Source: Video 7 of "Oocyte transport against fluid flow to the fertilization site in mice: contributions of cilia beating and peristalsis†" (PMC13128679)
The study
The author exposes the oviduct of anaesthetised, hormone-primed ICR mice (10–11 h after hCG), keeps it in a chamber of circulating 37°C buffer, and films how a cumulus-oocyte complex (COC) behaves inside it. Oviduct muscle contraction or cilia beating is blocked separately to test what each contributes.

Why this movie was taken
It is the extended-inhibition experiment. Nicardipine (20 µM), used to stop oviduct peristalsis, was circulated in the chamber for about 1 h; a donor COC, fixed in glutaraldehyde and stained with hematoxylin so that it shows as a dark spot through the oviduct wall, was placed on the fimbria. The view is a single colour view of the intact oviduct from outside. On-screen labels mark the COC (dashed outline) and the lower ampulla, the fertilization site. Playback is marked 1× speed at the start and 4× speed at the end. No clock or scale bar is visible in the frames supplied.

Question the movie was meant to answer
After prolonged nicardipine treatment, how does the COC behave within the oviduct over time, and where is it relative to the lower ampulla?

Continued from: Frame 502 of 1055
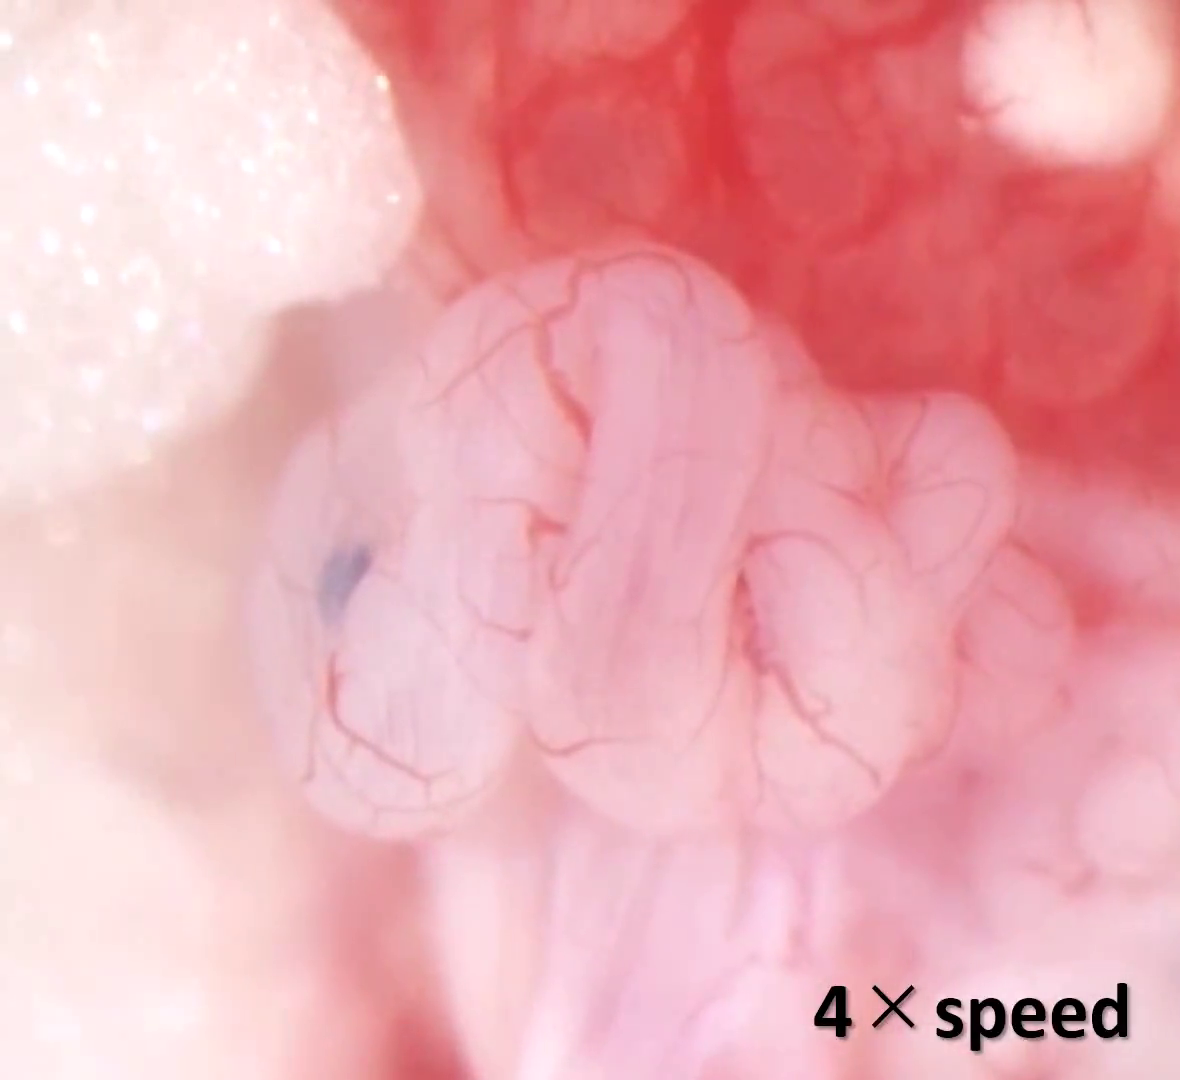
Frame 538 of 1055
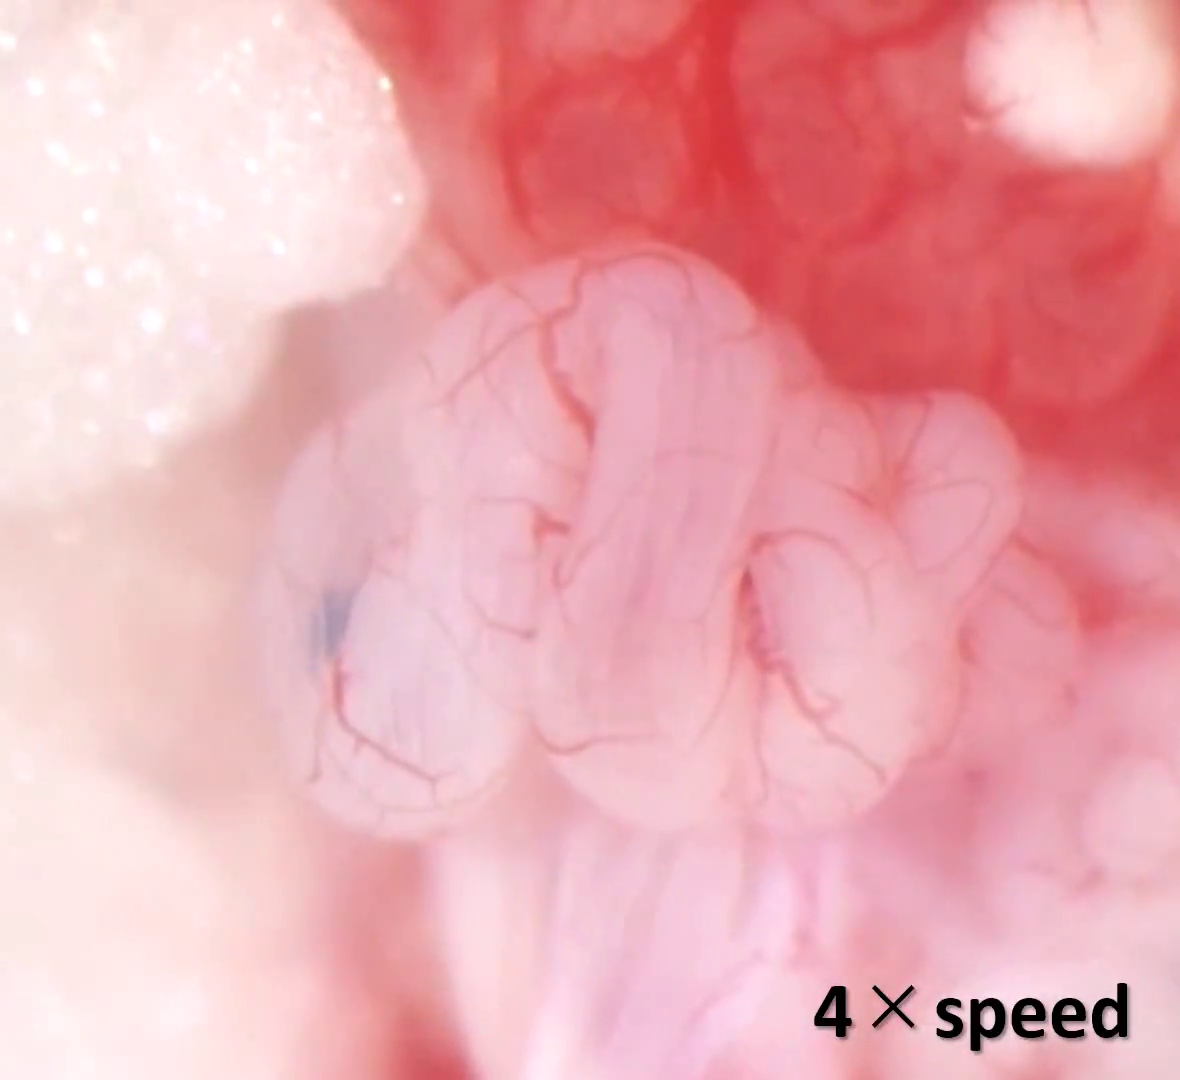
The COC now makes its largest quick step so far along its coil. It first backs away from the branched vessel by about a fifth of its length and looks broader, then moves about half a COC length toward the vessel within a few frames, even allowing for 4× playback. It gains a further quarter length more gradually, ending with its tip at the vessel. Because the gap to the vessel closes, this is movement inside the tube, and the earlier "lodged" reading holds only as a temporary hold-up.

Cilia may have pulled the COC past a fold that was resisting it. The quick part starts just before, and continues across, a strong whole-organ jolt, so a breath could have helped to free it, perhaps with a fluid pulse or weak residual contraction; other jolts of similar strength pass without such a step. No constriction ring is visible. The COC now looks narrower, paler and streaked lengthwise, probably because it is squeezed between or partly hidden by mucosal folds. It has not appeared in the lower ampulla.

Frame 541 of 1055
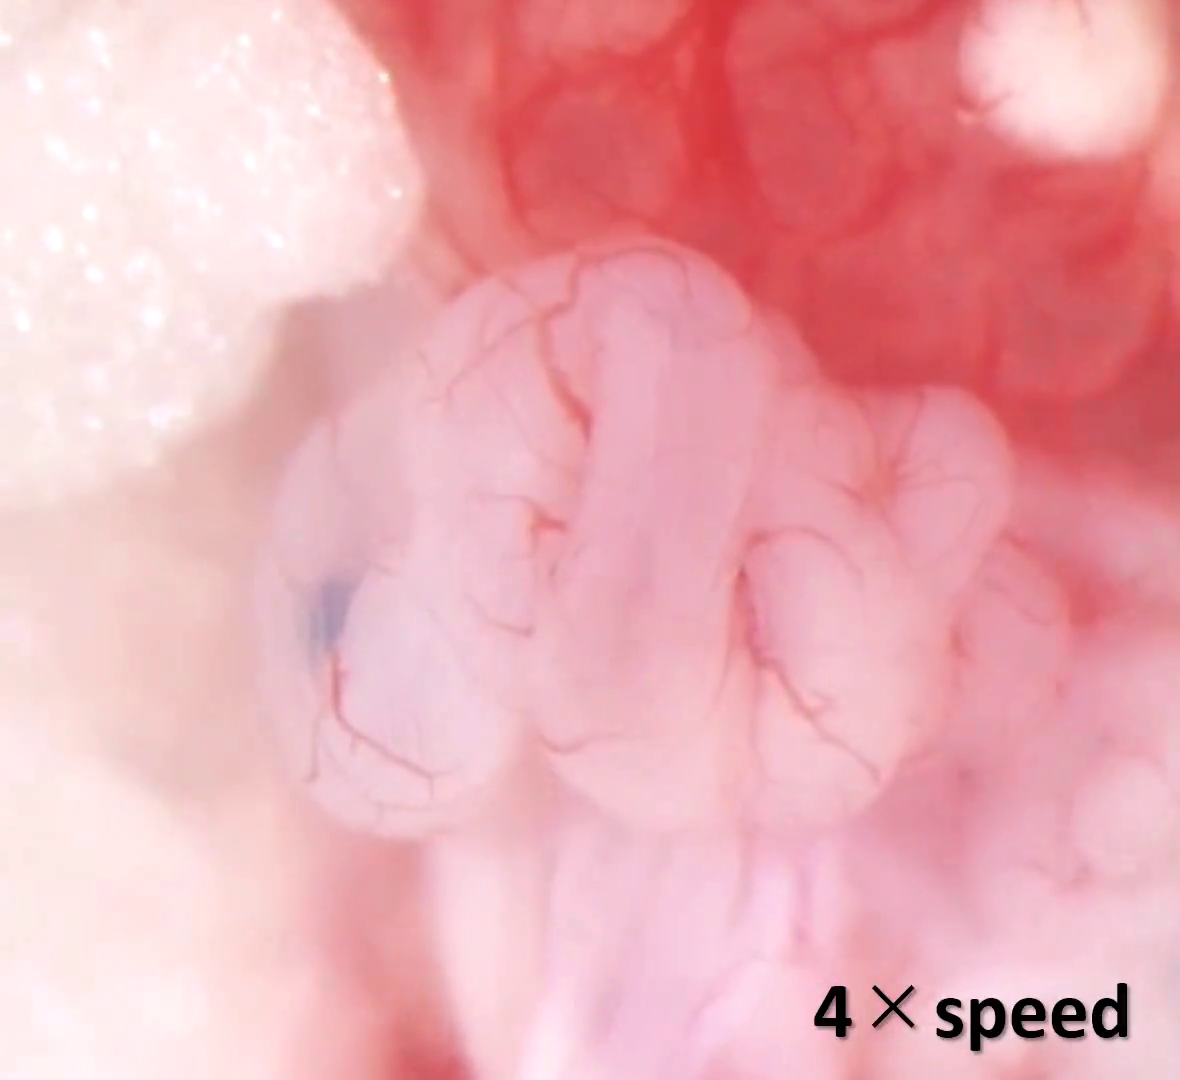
The COC holds the position it reached in its last step, its tip still at the branched vessel, while another brief jolt displaces the whole oviduct. The coils, COC and neighbouring tissue shift and blur together for a single frame, then almost fully recover in the next. No coil narrows, so this again fits a breath or other body movement rather than smooth muscle contraction.

The jolt carries the COC along with its coil but does not advance it past the vessel. Like the earlier jolts that left it in place, this weakens the idea that a breath alone caused its recent step, although a breath could still help loosen a COC that cilia are already pulling. The COC looks slightly broader at its trailing end afterwards, perhaps from a small turn or a changed view through the folds and wall; that is too little to count as transport. The lower ampulla still shows no dark mass, and the interval is too short to test slow ciliary carriage.

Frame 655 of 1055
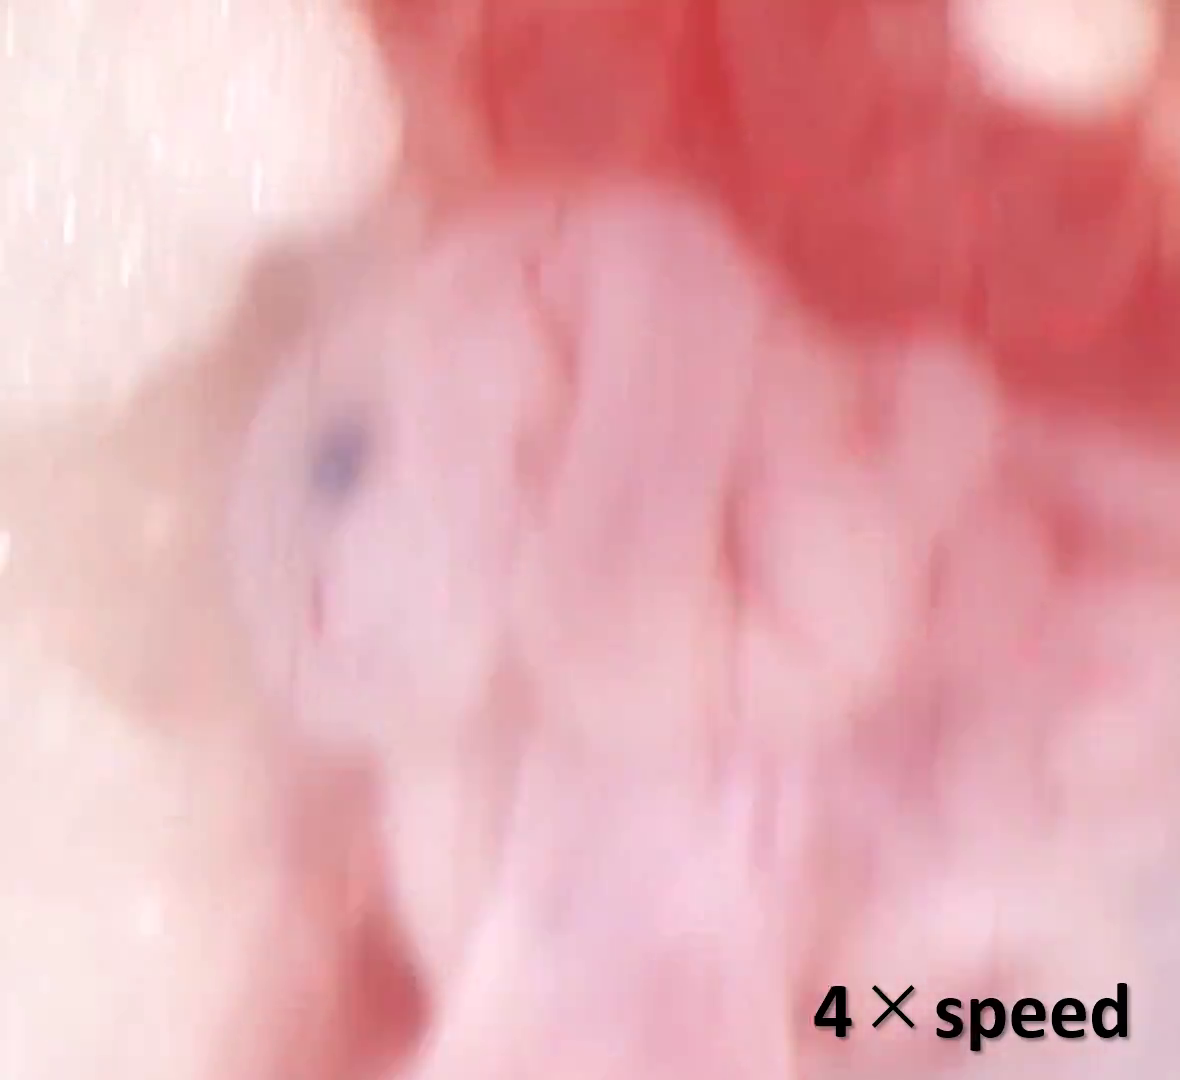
The COC reverses along its coil and loses all of its recent advance. It first edges about a quarter of its length farther, so that its tip overlaps the end of the branched vessel, then backs away in stages: a drop of about half a length, a pause of some 25 frames, then a longer steady slide. In total it retreats by slightly more than one COC length, ending farther from the vessel than it stood before the quick step. The slide spans several whole-organ jolts and also continues in the quiet frames between them, so it is movement inside the tube. There is no delivery to the lower ampulla, which shows no dark mass.

In the oviduct, cilia drive contents toward the uterus, so steady ciliary beating alone does not easily explain a retreat of this size. In other mouse work, oviductal fluid flows toward the ovary, against the cilia [PMC7902839]; such backflow could carry the COC back when traction fails. The COC may also have pushed into a narrow space between mucosal folds and been sprung back, and its return to a broader, darker outline fits release from there. Weak residual contraction is not excluded, although no constriction ring is visible.

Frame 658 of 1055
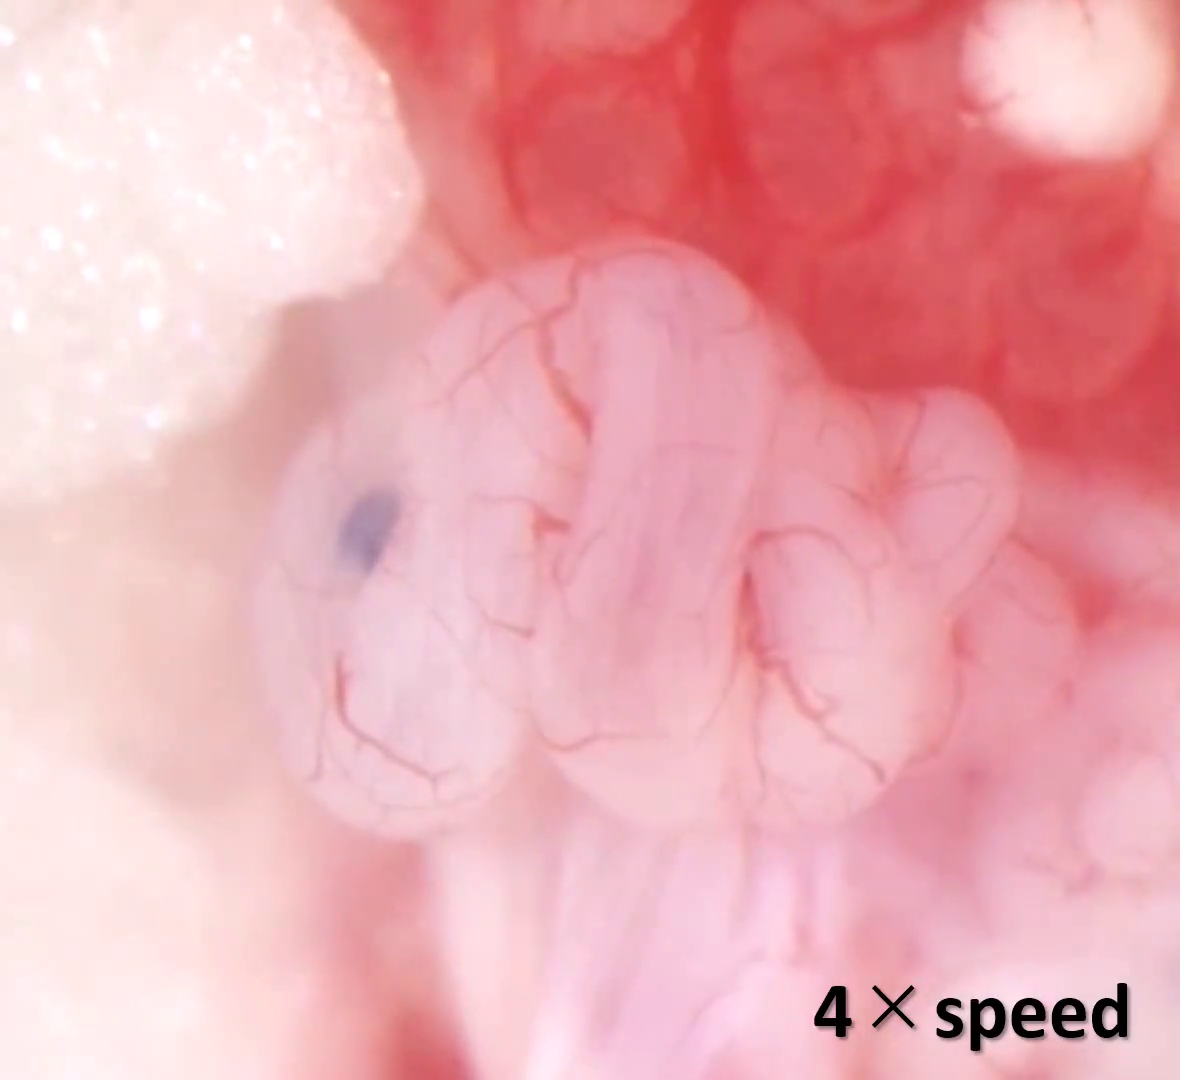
The oviduct falls back from the jolt almost at once and then stays steady, carrying the COC with it. Its coils return to full width with their surface vessels in the former arrangement, and neighbouring tissue moves back too, so this again fits a breath or other body movement lifting the organ rather than smooth muscle squeezing one segment.

The COC is left with a clear gap to the branched vessel, slightly wider than just before the jolt. Its earlier retreat was therefore a real shift inside the tube, not an artefact of the blurred, displaced view, and the retreat has not yet ended. The added shift is only about a seventh of its length, and it may simply continue the slide already under way rather than being caused by the jolt. The COC is again a compact, oblique body, its sharper outline coming from restored focus. It is probably between mucosal folds, where any ciliary pull is not producing forward progress over so short an interval. The lower ampulla still shows no dark mass.

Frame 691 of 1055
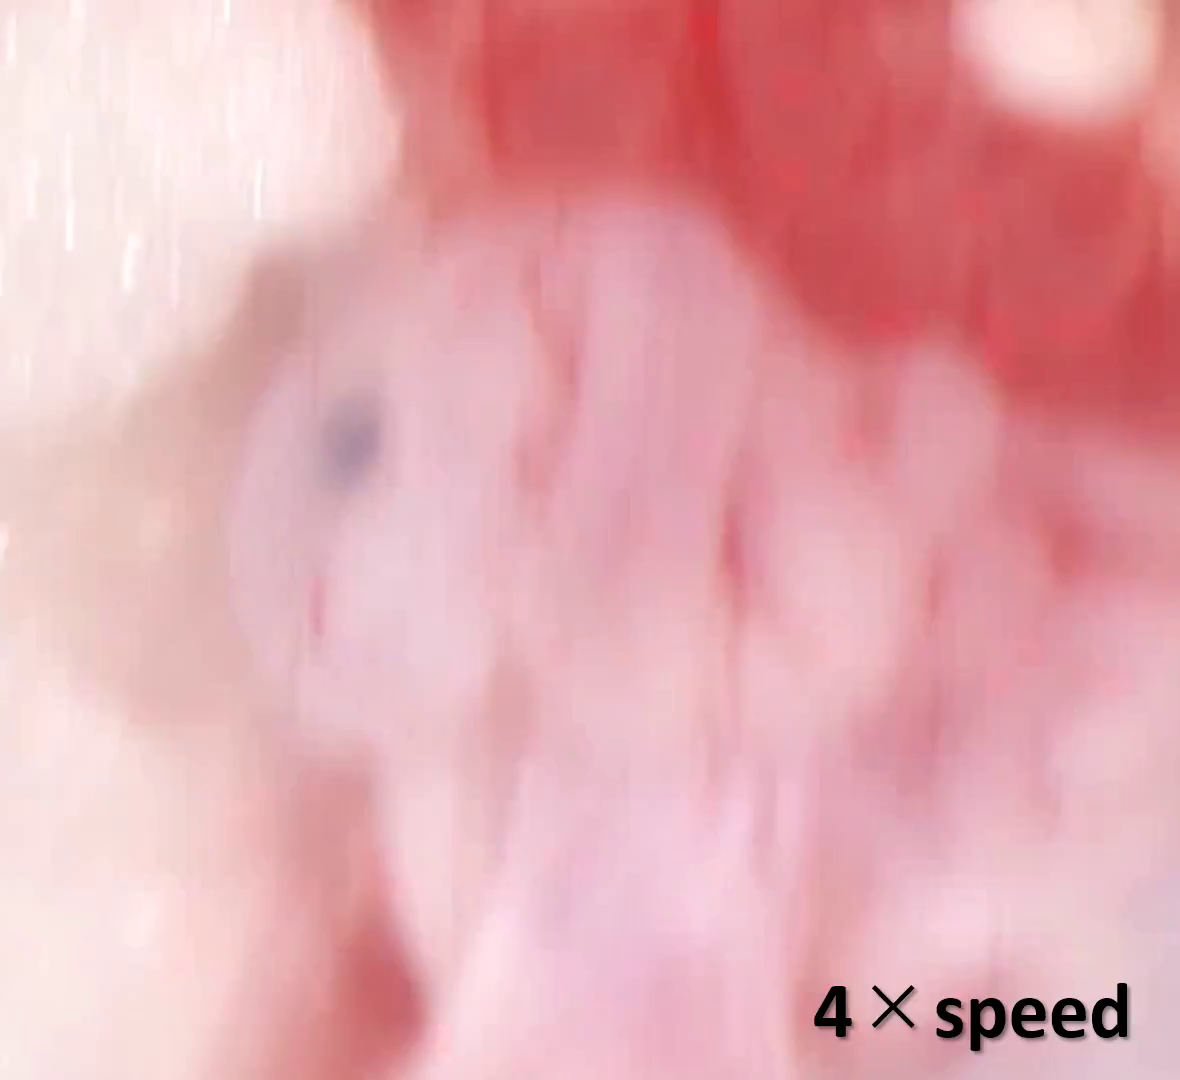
The COC makes no forward progress. It nudges toward the branched vessel by a small fraction of its length, then slides slowly back, ending slightly farther away than it began, as a compact, oblique body. This stretch covers four times its playback duration, so any ciliary traction is at best balanced by resistance or backflow, or acts on a COC that has lost good contact with the epithelium. Cilia may still be beating, but their motion cannot be resolved here. The backward drift is much slower than the earlier retreat, and small enough that a slight change of view contributes some uncertainty.

The oviduct is lifted several times at the usual spacing, recovering after each until the strongest jolt, which is still under way. Coils, COC and surrounding tissue move together and no constriction travels along the tube, again favouring breathing over peristalsis. The COC's present paleness is blur, so its exact gap to the vessel cannot be judged until the organ settles. The lower ampulla shows no dark mass while in focus.

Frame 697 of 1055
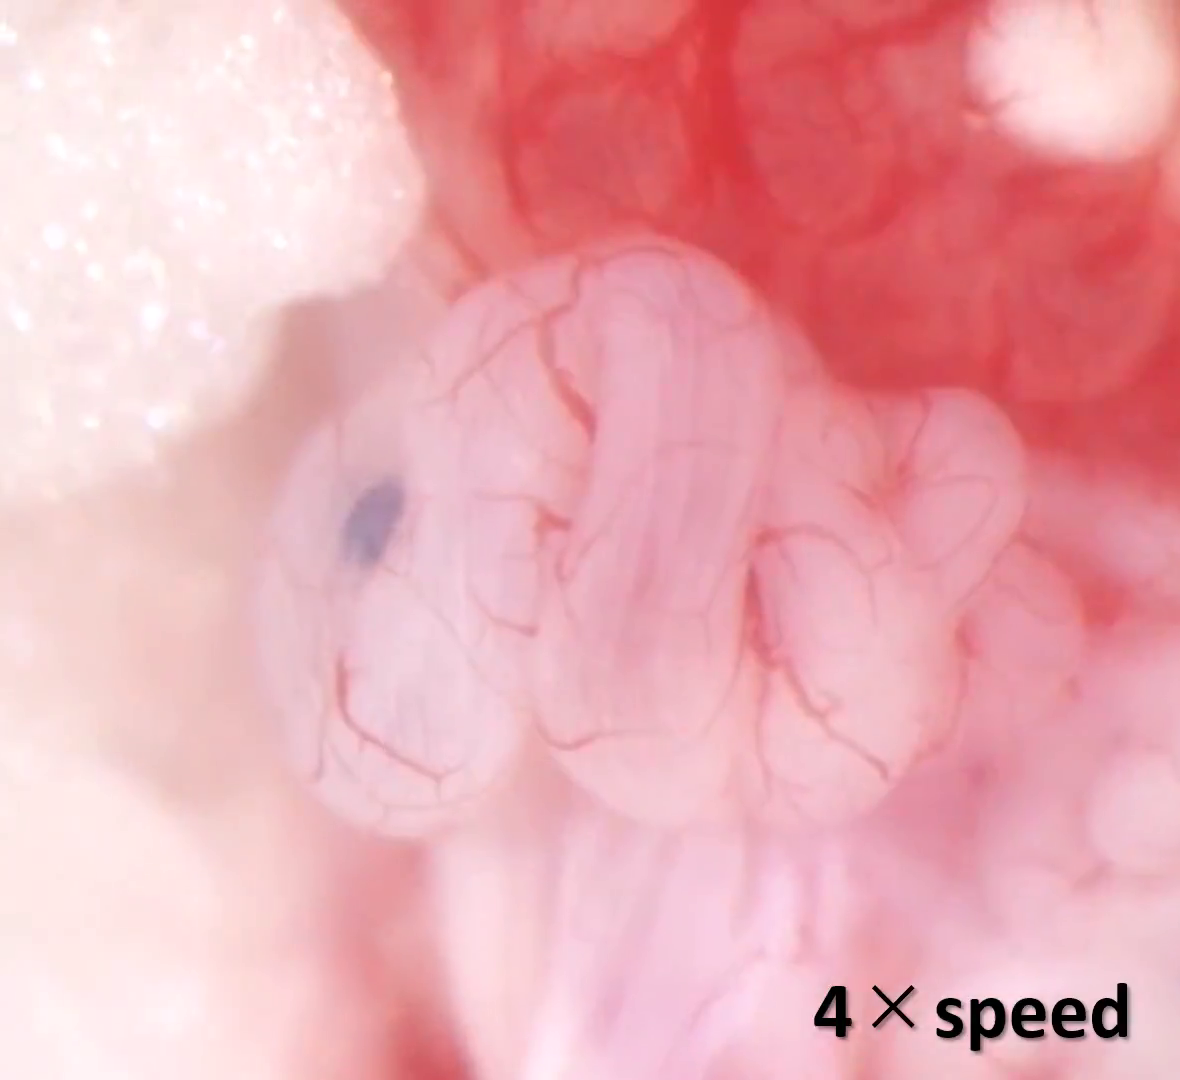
The oviduct settles after the strong jolt, and the COC comes to rest with its gap to the branched vessel essentially unchanged. That resolves the uncertainty left by the blur: the jolt neither advanced the COC nor pushed it back. Most of the recovery occurs within one frame, and a smaller settling follows over the next few. The coils regain their shape and surface vessels together, with no local narrowing, which again favours a breath or other body movement over smooth muscle contraction under nicardipine.

The COC sharpens into the same compact, oblique body, probably still held between mucosal folds. Staying put through so abrupt a movement suggests that friction or contact with the epithelium holds it firmly enough that shaking the organ does not dislodge it. Any ciliary pull produces no measurable progress here, although the steady stretch is too short to test slow creep. The lower ampulla is back in focus, showing its lengthwise folds and no dark mass, so the COC has still not reached the fertilization site.

